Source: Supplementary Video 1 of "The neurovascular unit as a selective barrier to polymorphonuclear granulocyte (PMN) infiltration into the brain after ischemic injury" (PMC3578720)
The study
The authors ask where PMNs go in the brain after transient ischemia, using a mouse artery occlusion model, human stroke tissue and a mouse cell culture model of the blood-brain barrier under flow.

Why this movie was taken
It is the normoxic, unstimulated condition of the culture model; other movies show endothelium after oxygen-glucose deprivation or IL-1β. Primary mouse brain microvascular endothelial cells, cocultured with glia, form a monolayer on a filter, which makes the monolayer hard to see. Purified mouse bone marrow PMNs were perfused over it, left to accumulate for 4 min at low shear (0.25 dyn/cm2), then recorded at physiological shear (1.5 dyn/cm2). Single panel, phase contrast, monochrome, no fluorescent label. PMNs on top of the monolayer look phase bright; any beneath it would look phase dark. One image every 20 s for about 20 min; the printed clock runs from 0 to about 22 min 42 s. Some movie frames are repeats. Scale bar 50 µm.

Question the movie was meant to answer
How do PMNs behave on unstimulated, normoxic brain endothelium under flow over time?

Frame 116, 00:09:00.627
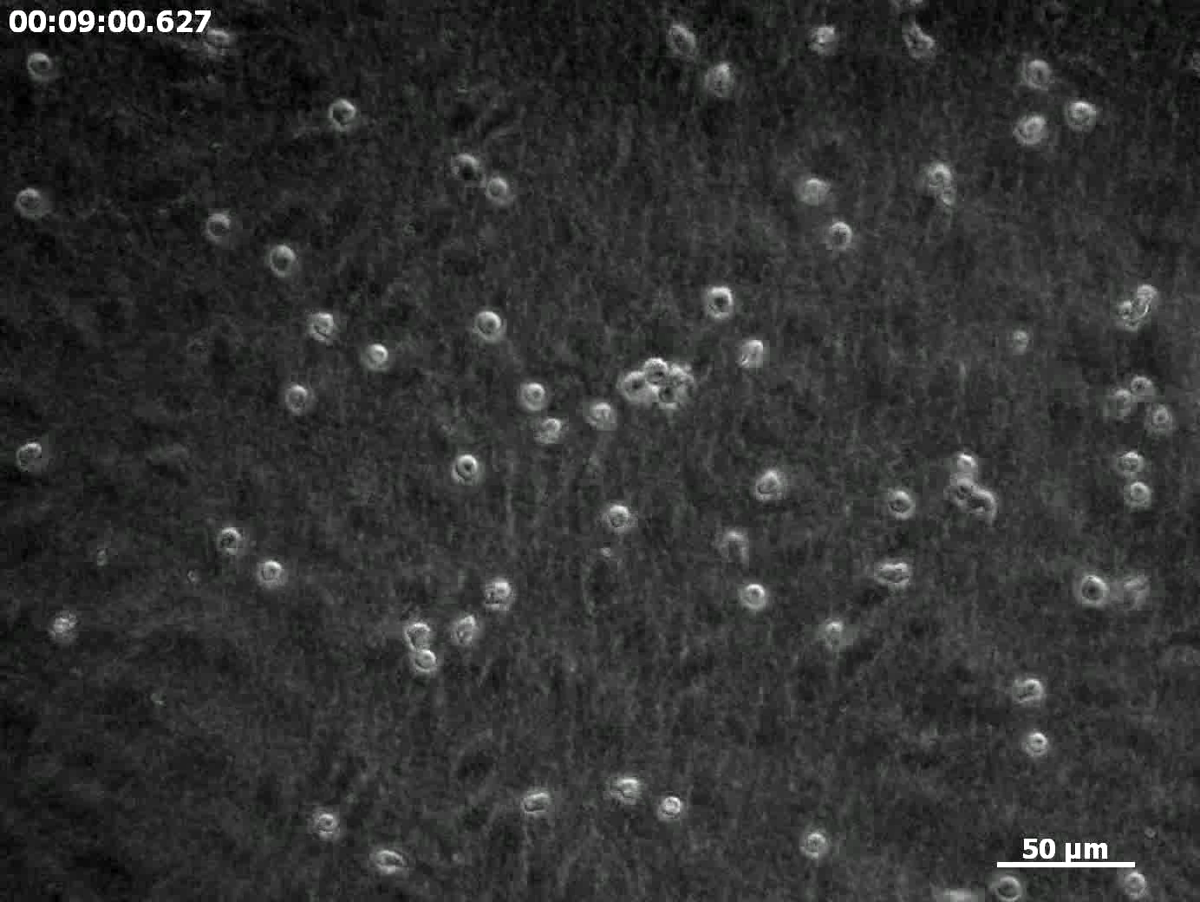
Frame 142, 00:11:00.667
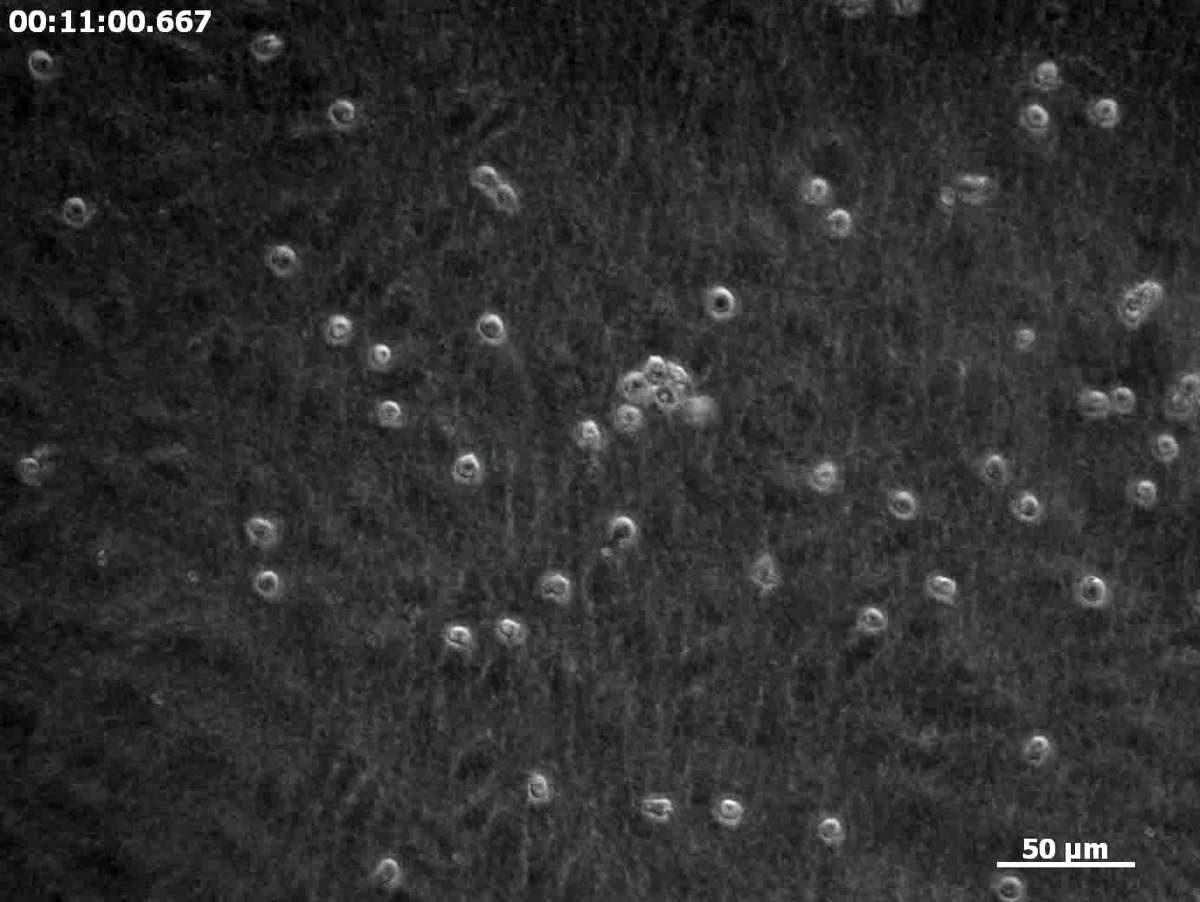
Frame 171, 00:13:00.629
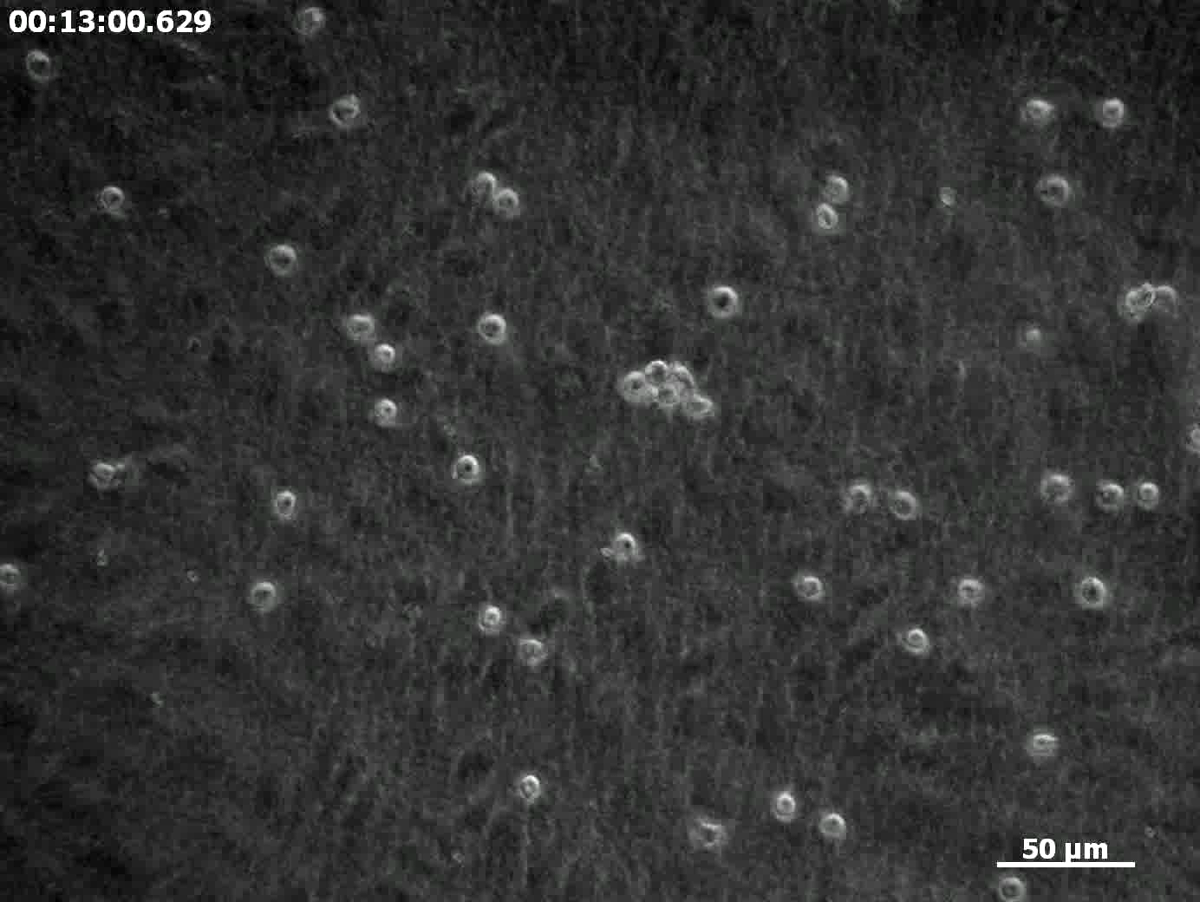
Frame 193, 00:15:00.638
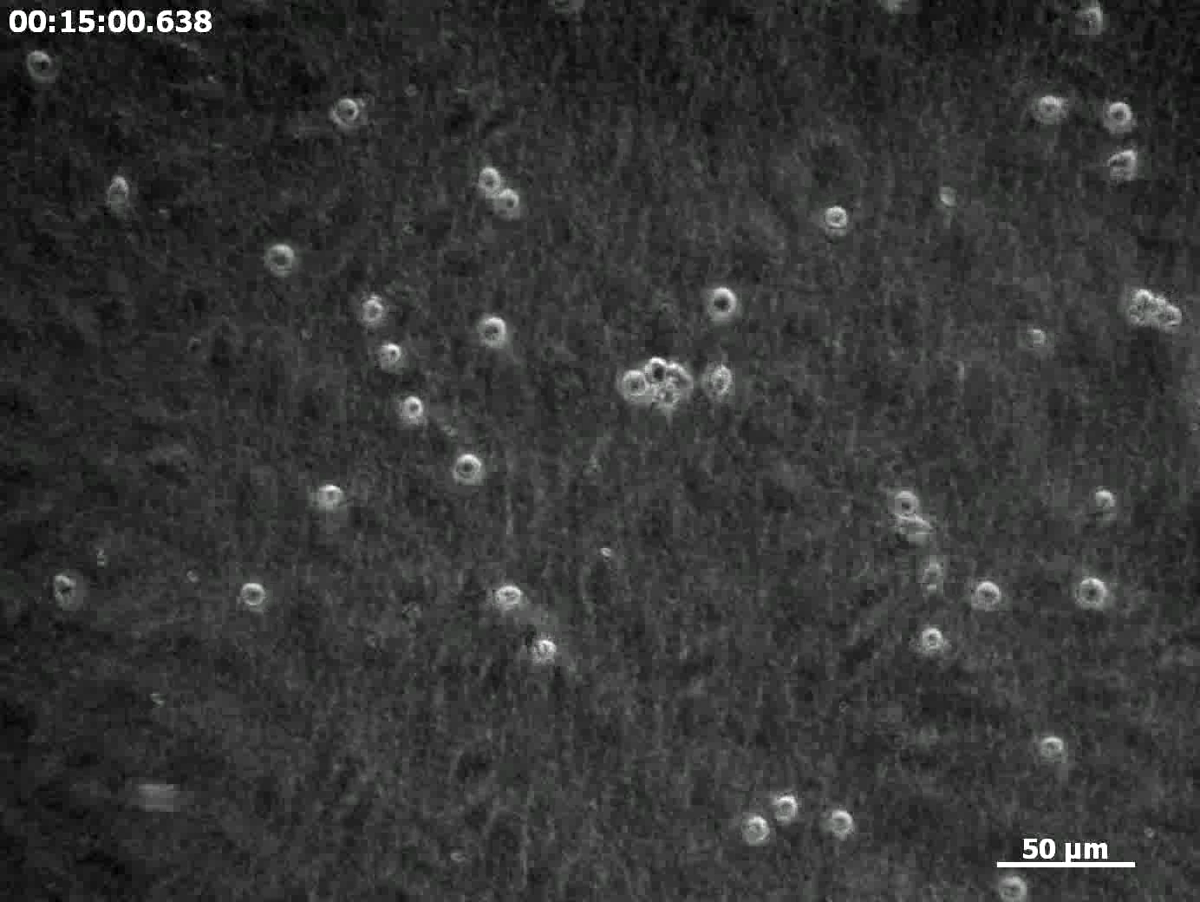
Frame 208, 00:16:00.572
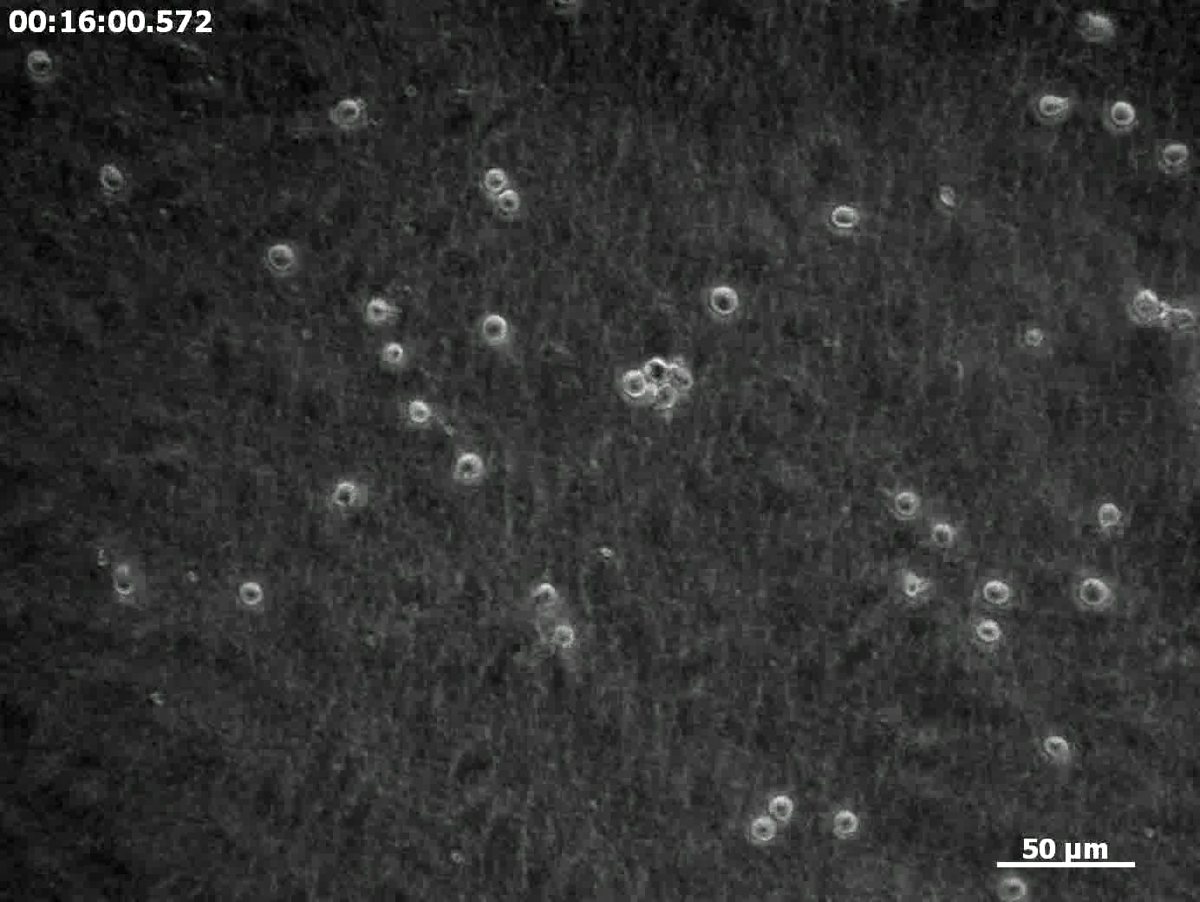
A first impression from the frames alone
A neutrophil probably crosses unstimulated, normoxic brain endothelium under flow. Seen: the cell stays at almost one place from about 11:00 to 12:00, shrinks to a small bright body at 12:20, and by 12:40-13:00 a dark patch with a pale hazy edge lies there. A detached cell should vanish at full size and leave nothing. Known: cells marked as crossing in the companion IL-1β movie follow the same sequence. Inference: resting endothelium is not fully closed to neutrophils, and the cell dwells for over a minute before a crossing that takes about 20-40 s. This matters because the movie serves as the negative baseline.

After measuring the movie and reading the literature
Rare neutrophil crossing of resting brain endothelium
In the unstimulated control movie 1 of 62 scored neutrophil disappearances looks like a true passage beneath the brain endothelial layer, a rare baseline event that the paper's own graph already plots at about 3% although its text plays it down.

The movie is the quiet baseline of a flow assay: mouse neutrophils on unstimulated, normoxic brain endothelium, where most simply detach. What it cannot test comes first: there is no z-section and no junction label, so nothing here proves a cell lies beneath the layer or that the layer is intact.

Within that limit the first reader's description holds. One crawler stays within about 4 µm from 11:00 to 12:00 at 564-719 px, drops to 275 px at 12:20, and at 12:40 its bright body is gone. Beside its last position lies a phase-dark patch with a pale rim. Brightness there was 0.97-1.07 of background in every clear frame before the cell arrived and is 0.66 at 12:40. It is the darkest of 62 scored endings (-0.383, next -0.201), and 0.51% of same-time random points are as dark. So the count is 1 of 62.

The companion movies serve as controls. In the IL-1β movie the cell that the authors mark as crossing shrinks to a dot, then shows a pale crescent with a dark body that moves off; 7 of 54 endings score below -0.27, at least one falsely. The oxygen-glucose deprivation movie has one clear event among 86. The sequence is the assay's normal signature of diapedesis. The shrunken stage can last longer in IL-1β, so the reader's 20-40 s should not be generalised.

A second cell of the group stops within 0.8 µm of the same point, shrinks to 159 px at 16:40 and is gone at 17:00. I first rated it probable. The added test went against it: 82% of random points darken as much, and only brightening is unusual. It is now about even. A third neighbour vanishes at nearly full size without a dark trace. The pale crescent at the site stands out until about 20:40, then is ordinary after refocusing.

How new is it? The text says OGD endothelium did not give diapedesis, 'resembling' normoxia, but Fig. 4b plots about 3% for both (by eye). At about 67 arrested cells per field that is about two cells. The event is therefore real but ordinary, and already in the paper's graph; only the wording hides it. Reuse of crossing sites is described for TNFα-treated HUVEC. I did not find it for resting brain endothelium in a limited search, and this movie supports it only weakly. Labelled junctions and z-stacks over many resting fields would show whether rare crossings cluster at living junctions or at culture defects.

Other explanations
1) Detachment leaving a fragment (about 0.06): the small body is gone in the next image and a larger dark area replaces it; most other endings leave plain background.
2) Endothelial retraction or a lifted edge while the cell is washed away (about 0.07): a pale rim and dark centre fit, and the later crescent fits well; shrinkage to a dot fits less well.
3) Focus or compression artefact (about 0.02): focus changes are mainly after 14:00 and at 21:00; the event is local and lasts over several images.
4) Passage through a pre-existing hole in the monolayer or over a damaged spot: a form of crossing that this movie cannot separate from diapedesis through intact endothelium.

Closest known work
Nearest: PMC3578720 (source; passages and Fig. 4 opened): the same assay, baseline diapedesis plotted at about 3%. What is left as new is only which cell, when and where.
PMC10407253 (passages opened): on TNFα-treated HUVEC a second neutrophil often crosses near the same endothelial cell within 5 min, and second-wave cells lie near first-wave ones; inflamed, human, non-brain.
PMC8437435 (passages opened): junctional membrane protrusions as crossing hotspots on TNFα-treated HUVEC.
PMC11999694 (passages opened): T cells on non-stimulated and stimulated pMBMECs at 1.5 dyn/cm2, crossing scored as bright to dark; different cell.
PMC6786895 (passages opened): neutrophil transmigration through IL-1β-treated bEnd5 given as fold over vehicle, implying a non-zero baseline; static, 24 h.
PMC3634075 (passages opened): crossing scored as whole cell phase-dark under HUVEC.
PMC6456621 (abstract only): extravasation hotspots in vivo.

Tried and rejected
Shrinkage alone as a detector: broken or merged tracks gave false small-area endings (frames 50, 55, 106). The darkness score has false positives in crowded places (IL-1β frame 127). Darkness test on the second and third cells: did not support crossing. Nearest-ending distance as a test of site reuse: uninformative because broken tracks give close pairs. Late-minus-early difference map: dominated by moved cells and refocusing. Texture and bright-pixel test: significant at frames 233-267, not at 284-292. The first tracking script printed nothing and was redone.

